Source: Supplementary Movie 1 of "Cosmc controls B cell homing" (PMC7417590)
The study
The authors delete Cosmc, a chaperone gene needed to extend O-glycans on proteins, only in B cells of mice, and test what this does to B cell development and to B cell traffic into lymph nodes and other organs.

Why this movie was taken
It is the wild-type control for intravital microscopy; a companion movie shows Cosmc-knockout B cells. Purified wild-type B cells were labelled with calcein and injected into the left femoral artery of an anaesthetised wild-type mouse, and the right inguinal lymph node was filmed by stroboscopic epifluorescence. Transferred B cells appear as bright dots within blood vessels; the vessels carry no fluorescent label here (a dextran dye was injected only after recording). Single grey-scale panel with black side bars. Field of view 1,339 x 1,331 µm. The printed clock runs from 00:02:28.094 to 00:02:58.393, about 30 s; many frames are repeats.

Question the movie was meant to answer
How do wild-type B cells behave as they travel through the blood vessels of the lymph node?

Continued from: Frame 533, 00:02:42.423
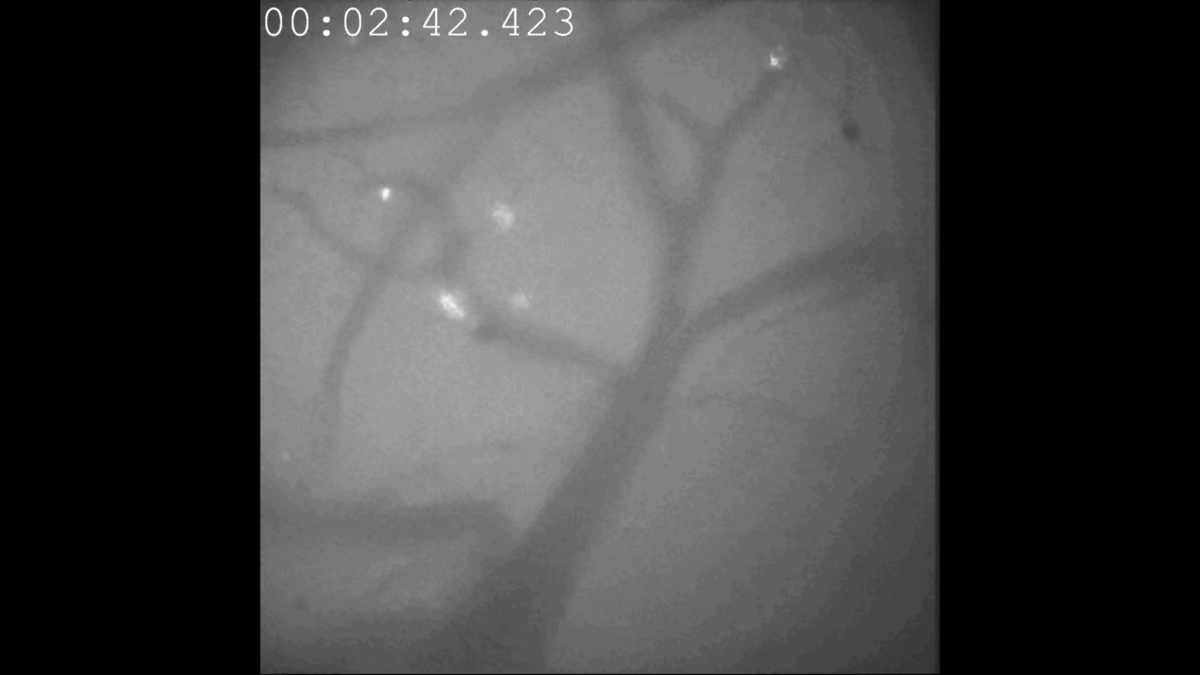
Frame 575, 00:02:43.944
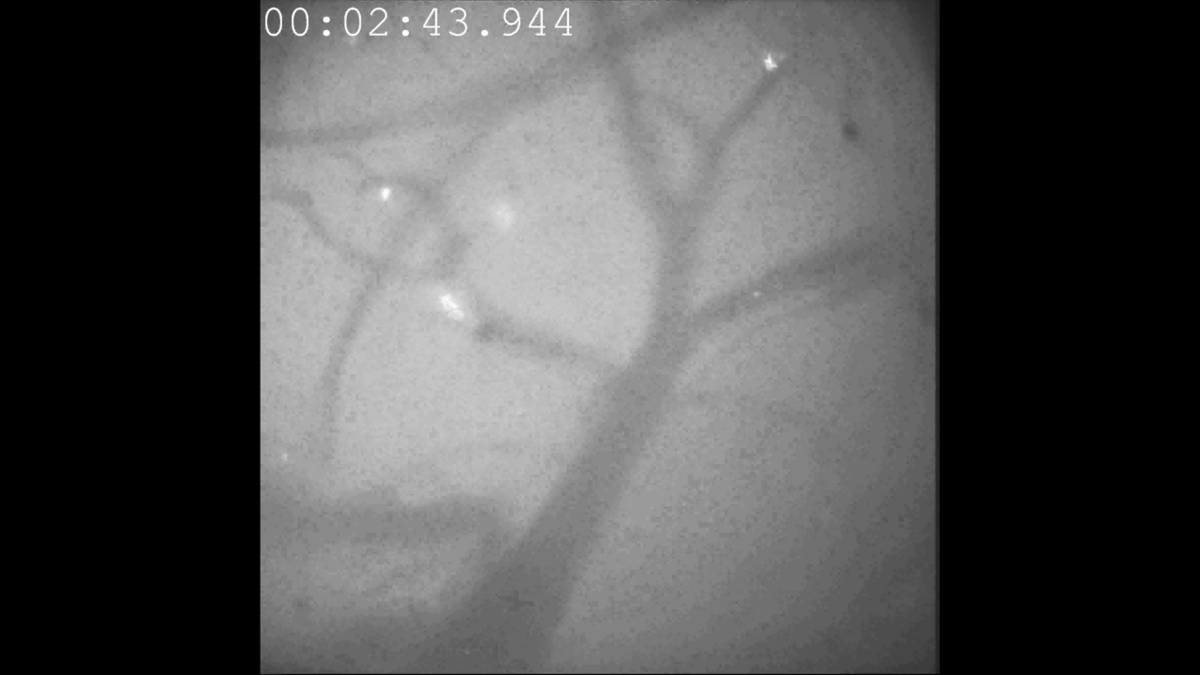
The B cell in the small upstream branch slipped and gripped again. It held for another 0.4 s, jumped about 8 µm down the branch within 0.15 s, then moved only 2-3 µm over the following second, while the looping-branch cell stayed fixed. Its outline changed with the jump, leaving a dimmer lobe beside it for a while, so it may have been re-anchoring or another cell may have been touching it. A single short slip between two holds fits bonds failing and quickly re-forming, as with partly activated LFA-1 on ICAM-1 backed by selectin tethers; shifting in a tight spot is also possible.

The defocused cell above the lower side branch crept on and was lost from view. About 0.3 s later a faint cell, probably the same one, was at that branch's head, and it ran toward the trunk at about 0.6-0.8 mm/s, then down the trunk at 0.9-1.2 mm/s, without braking. If so, its unresolved vessel feeds this side branch, and blood can reach the branch without passing the cluster.

A new dot in the large tributary cannot yet be classified. The looping-branch cell and cluster have held for almost 16 s.

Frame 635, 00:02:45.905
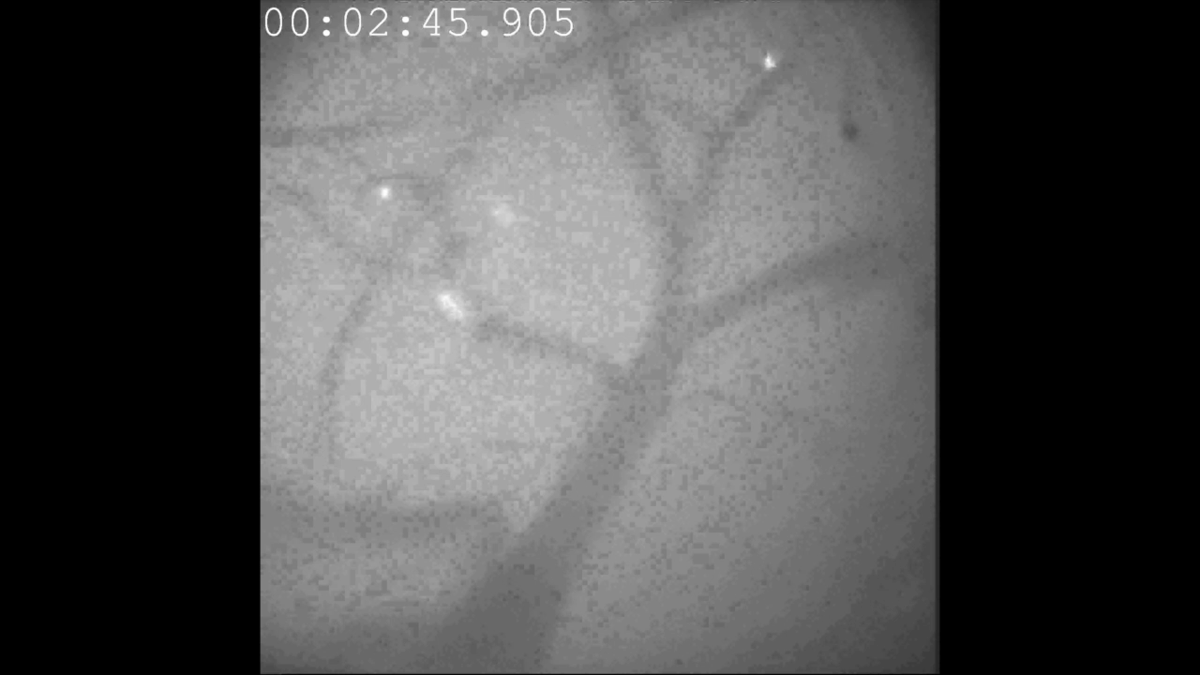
The B cell in the small upstream branch is holding again after its slip. It has stayed within about 3 µm for almost 2 s more, bringing this hold to about 3 s, longer than the earlier roller's 2.1 s pause, and has now stayed near this spot for about 6 s. A short slip followed by renewed holding would fit chemokine-activated LFA-1 strengthening its bonds to ICAM-1 while selectin tethers keep the cell at the wall. No other cell can be seen passing it, however, so lodging in a narrow segment remains possible.

The dot in the large tributary was probably a free-flowing B cell: matching faint dots mark a path through the confluence and down the trunk at a steady 1.3 mm/s, with no sign of braking. Flow in the main drainage path therefore remains brisk.

The looping-branch cell and the cluster have held for almost 18 s, still short of the usual 20-30 s sticking criterion.

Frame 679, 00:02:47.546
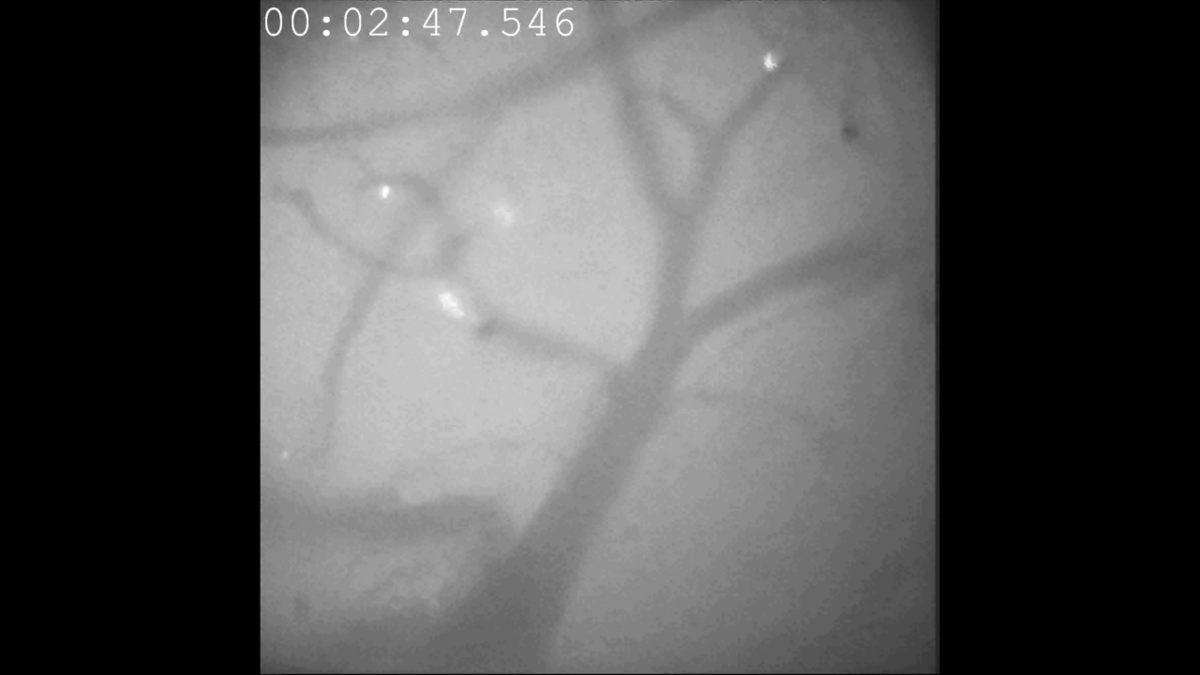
The B cell in the small upstream branch is holding its grip, which makes arrest more likely than another rolling pause. It stayed within about 3 µm for a further 1.6 s, extending its current hold to roughly 4.6 s, twice the earlier roller's pause, and its time near this spot to about 7.5 s. With drag from the blood pulling on it, steady holding would fit enough activated LFA-1 bonds to ICAM-1 to prevent another slip. No B cell passed it, however, so a lodged cell in a narrow or poorly flowing segment would look the same.

A faint, defocused B cell probably passed through the large vessel above the looping branch: it was visible in only one view and gone within 0.3 s, with no sign of lasting adhesion.

The looping-branch cell and the cluster have now held for about 19.5 s, almost at the lower limit of the sticking criterion. The defocused cell by the loop and the dim dot below the curved vessel are also unmoved.

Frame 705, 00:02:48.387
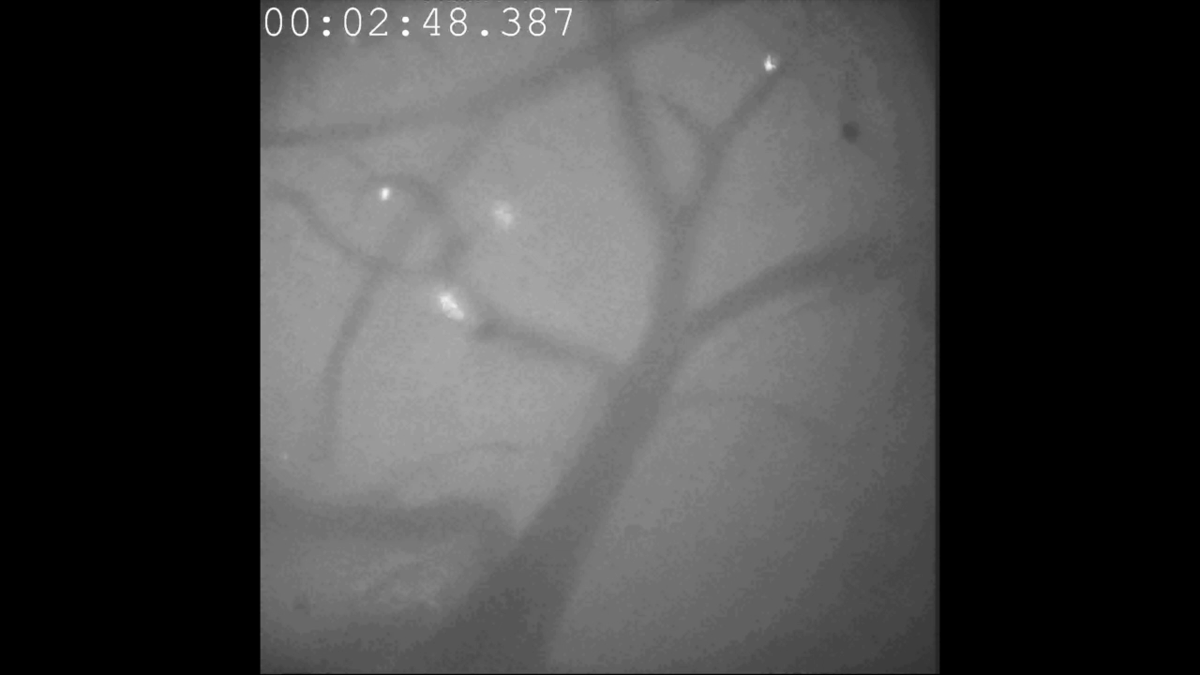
The looping-branch cell and the cluster have now held for 20.3 s, reaching the lower limit commonly used to score firm sticking. Both were already in place when the clip began, so their true dwell is longer. If they are inside the vessel, integrin bonds, probably LFA-1 to ICAM-1, are the likeliest anchor. In lymph nodes generally, such cells then crawl and B cells take about three minutes to cross the endothelium [PMC9715433], so an unchanged position now is expected. Plugging or an extravascular position still fits too.

The B cell in the small upstream branch also kept its grip, bringing its current hold to about 5.4 s. Its shift of a few micrometres matches that of the looping-branch cell and the cluster, so the tissue moved, probably with breathing, and the cell did not slip.

No new B cell can be followed through the trunk or branches in these 0.8 s, so the interval offers no fresh test of flow past the held cells.

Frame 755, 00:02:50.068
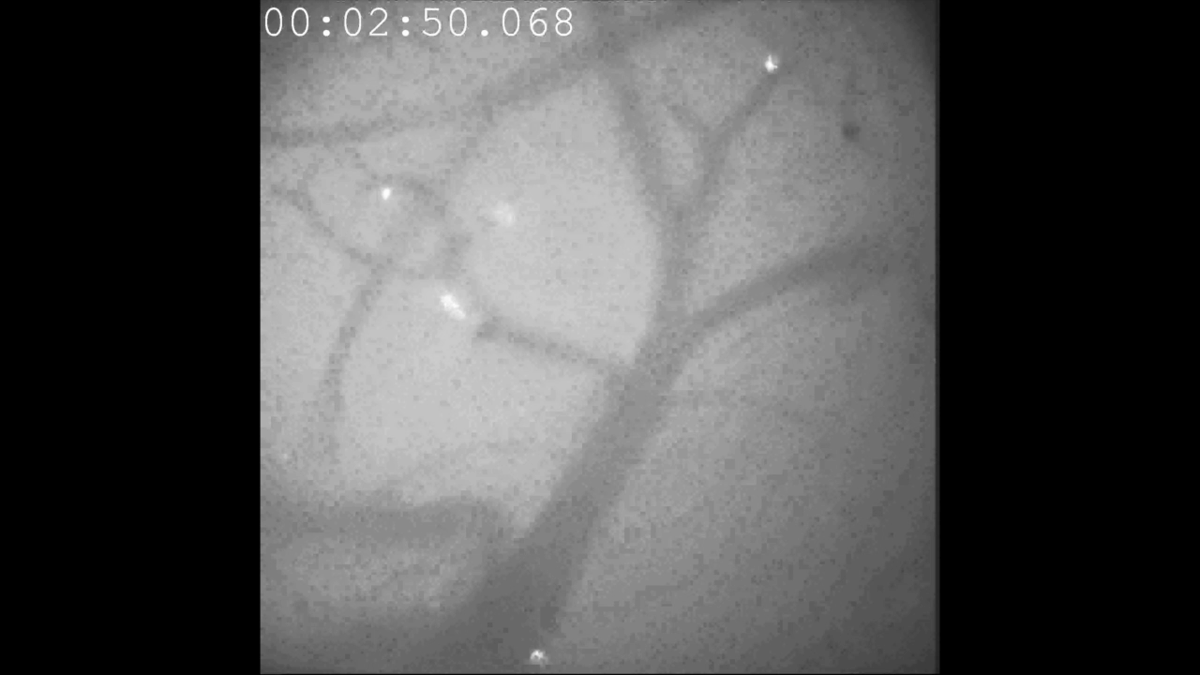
The large collecting venules are still carrying B cells past without capture. One cell travelled down the large tributary, entered the trunk and neared its wide end in 0.84 s, at about 0.9, then 1.2, then 0.8 mm/s. It never dropped toward the 100 µm/s of the first roller at this confluence. The late slowing probably reflects the widening trunk, where the same flow spreads over a larger cross-section, or a path nearer the wall. The cell stayed along the trunk margin on its tributary's side, as expected in laminar flow, where joining streams barely mix. Apparent closeness to the wall therefore did not produce lasting tethers; sparse L-selectin ligand or high shear could explain this, although its depth is unknown.

The B cell in the small upstream branch has now held for about 7 s, creeping only a few micrometres since its slip, which strengthens the case for integrin arrest. The looping-branch cell and cluster have held for 22 s. The passing cell used another route, so plugging remains untested.

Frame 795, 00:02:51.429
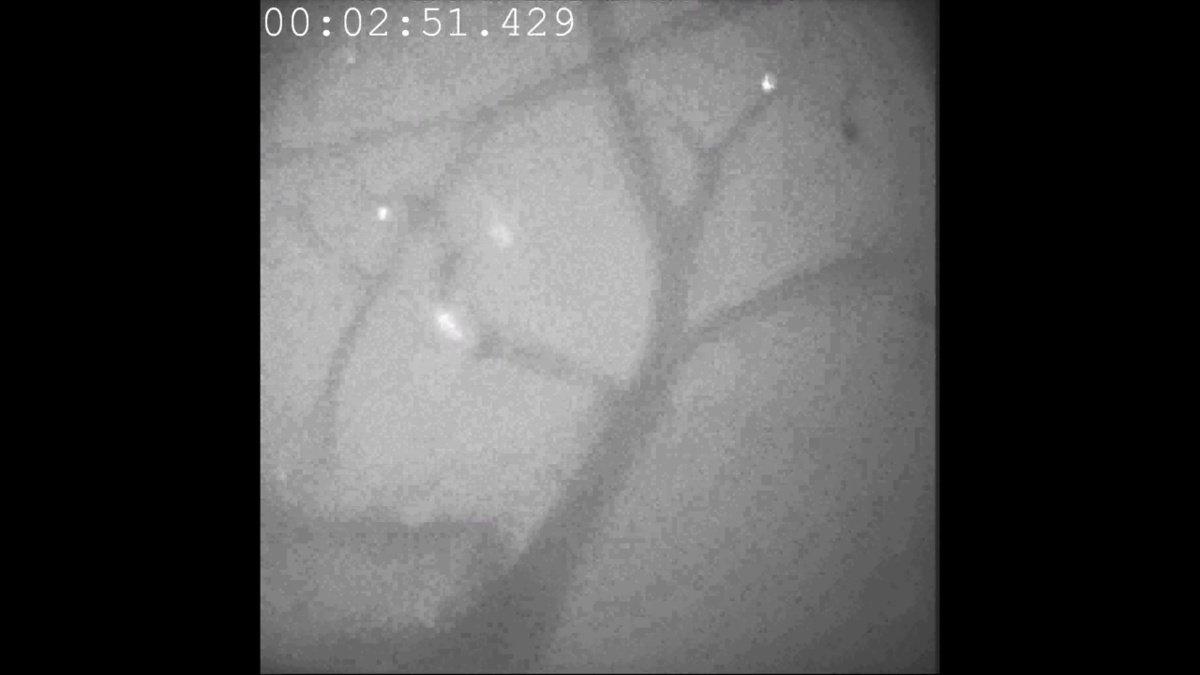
The held B cells stayed anchored while the lymph node itself moved. In the last 0.12 s the tissue jumped by nearly 40 µm, and the cell in the small upstream branch, the looping-branch cell, the cluster, the defocused cell by the loop and the dim dot all shifted with the vessels, matching to within a few micrometres. Breathing probably caused the jump, since rolling could not displace every cell and vessel together. The shared shift also places the dim dot in the tissue, so it is not dirt in the optics. It does not reveal the anchor, because integrin-bound, plugged and extravascular cells would all ride along.

Corrected for this motion, the upstream cell has held for about 8.5 s, about four times the earlier roller's pause, which favours LFA-1-mediated arrest. The looping-branch cell and cluster have held for 23.3 s.

The trunk cell left within 0.3 s, consistent with continued free flow. A faint dot away from the clear vessels appears only after the jump, so it may simply have come into view.

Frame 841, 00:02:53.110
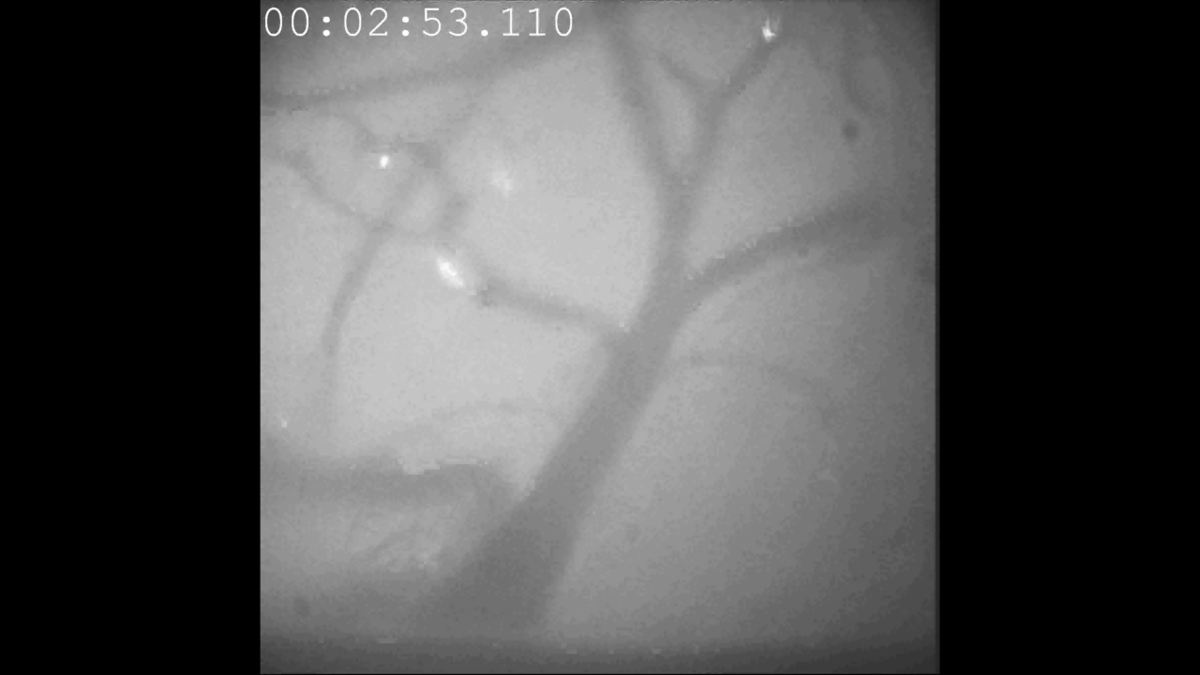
The held B cells kept their places on the vessel tree while the node lurched. The tissue shifted about 70 µm one way, then about 250 µm back within 0.3 s, then partly returned. That is large for the quiet breathing I suggested earlier; a gasp, body movement or repositioning by the operator now seems likelier. The looping-branch cell and cluster followed the vessels throughout and have held for 25 s, well into the usual sticking window.

The B cell in the small upstream branch left the field for up to 1.1 s and reappeared within a few micrometres of its old place on the branch. It is probably the same cell, now held for about 10 s, consistent with LFA-1 arrest. Because the vessel moved too, the lurch was not a strong test of the bond, and plugging remains possible.

The faint dot seen last time also moved with the tissue while in view, beside a fine vessel, so it is probably lodged. A bright B cell near the opposite edge appeared once and was gone within 0.3 s, probably passing in flow.

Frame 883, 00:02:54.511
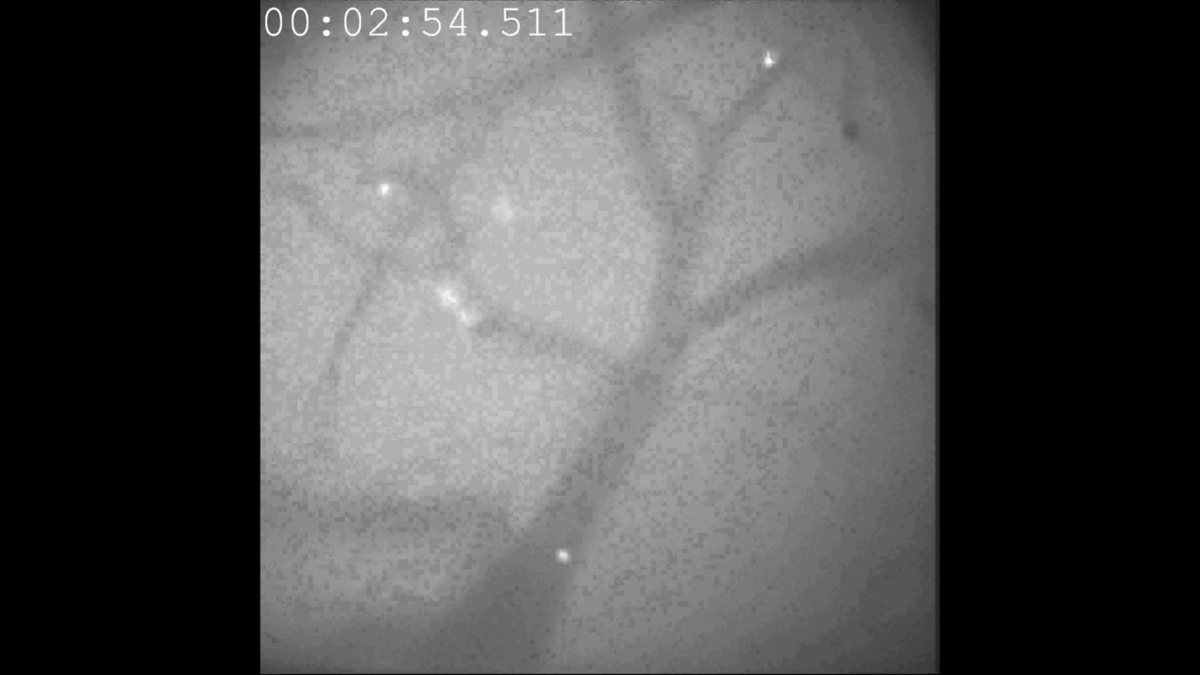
Blood flow remains brisk, and two more B cells ride it through the collecting venules without being captured. Allowing for tissue drift, a faint cell moved from the confluence down the trunk at about 1.35, then 1.0, then 0.7 mm/s. This repeats the earlier late slowing and fits flow spreading through a widening vein. A bright cell came down the large tributary at 0.5-0.7 mm/s, then sped up to 1.3 mm/s in the trunk, as expected where streams merge. Neither dropped to the 100 µm/s of the first roller.

The cell in the small upstream branch has now held for about 11.5 s, and the looping-branch cell for over 26 s; both drifted about 55 µm with the vessels. This fits integrin arrest, but plugging remains possible.

The cluster's signal lengthened into two lobes, extending perhaps 15-20 µm toward the side-branch mouth. A member may have slipped downstream, loosening the aggregate, although tilt or refocusing during the drift could also separate overlapping cells.

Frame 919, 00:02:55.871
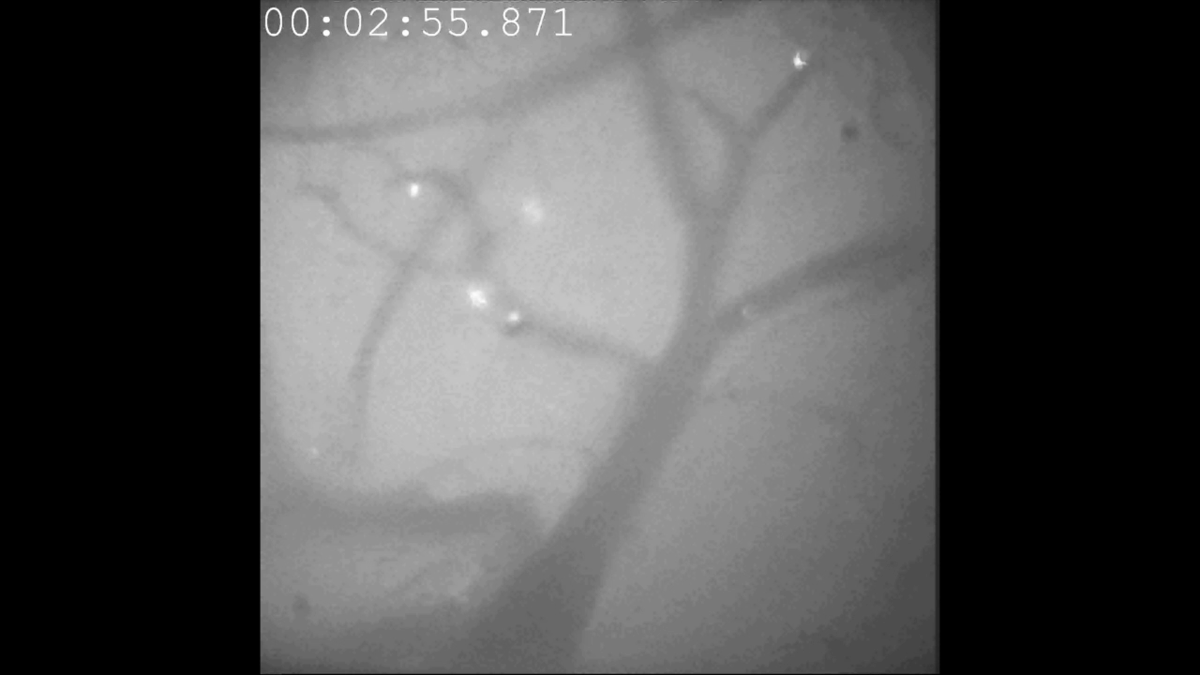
A B cell has pulled away from the cluster and stopped again at the mouth of the lower side branch, so tilt or refocusing no longer explains the two lobes. It travelled about 40-45 µm in 0.8 s, near 50 µm/s, then stayed within a few micrometres for 0.6 s. The cluster it left is now about 35 µm long, down from 50-55 µm, and roughly a quarter dimmer, so this cell was probably a member and not one rolling past from upstream. An earlier cell ran down this branch at roughly 0.6-0.8 mm/s, so this one is strongly braked, probably by L-selectin tethers. Held cells can therefore come loose again, which fits reversible adhesion better than permanent plugging.

In the large tributary, a small B cell probably crept at about 40 µm/s for 0.4 s, then sped up to 0.2-0.4 mm/s along the wall. That suggests brief tethering and release, so even this draining vessel can brake cells, although slow wall flow is possible. The earlier trunk cell left at 1 mm/s.

Corrected for tissue drift, the upstream cell has held for about 13 s and the looping-branch cell for nearly 28 s.

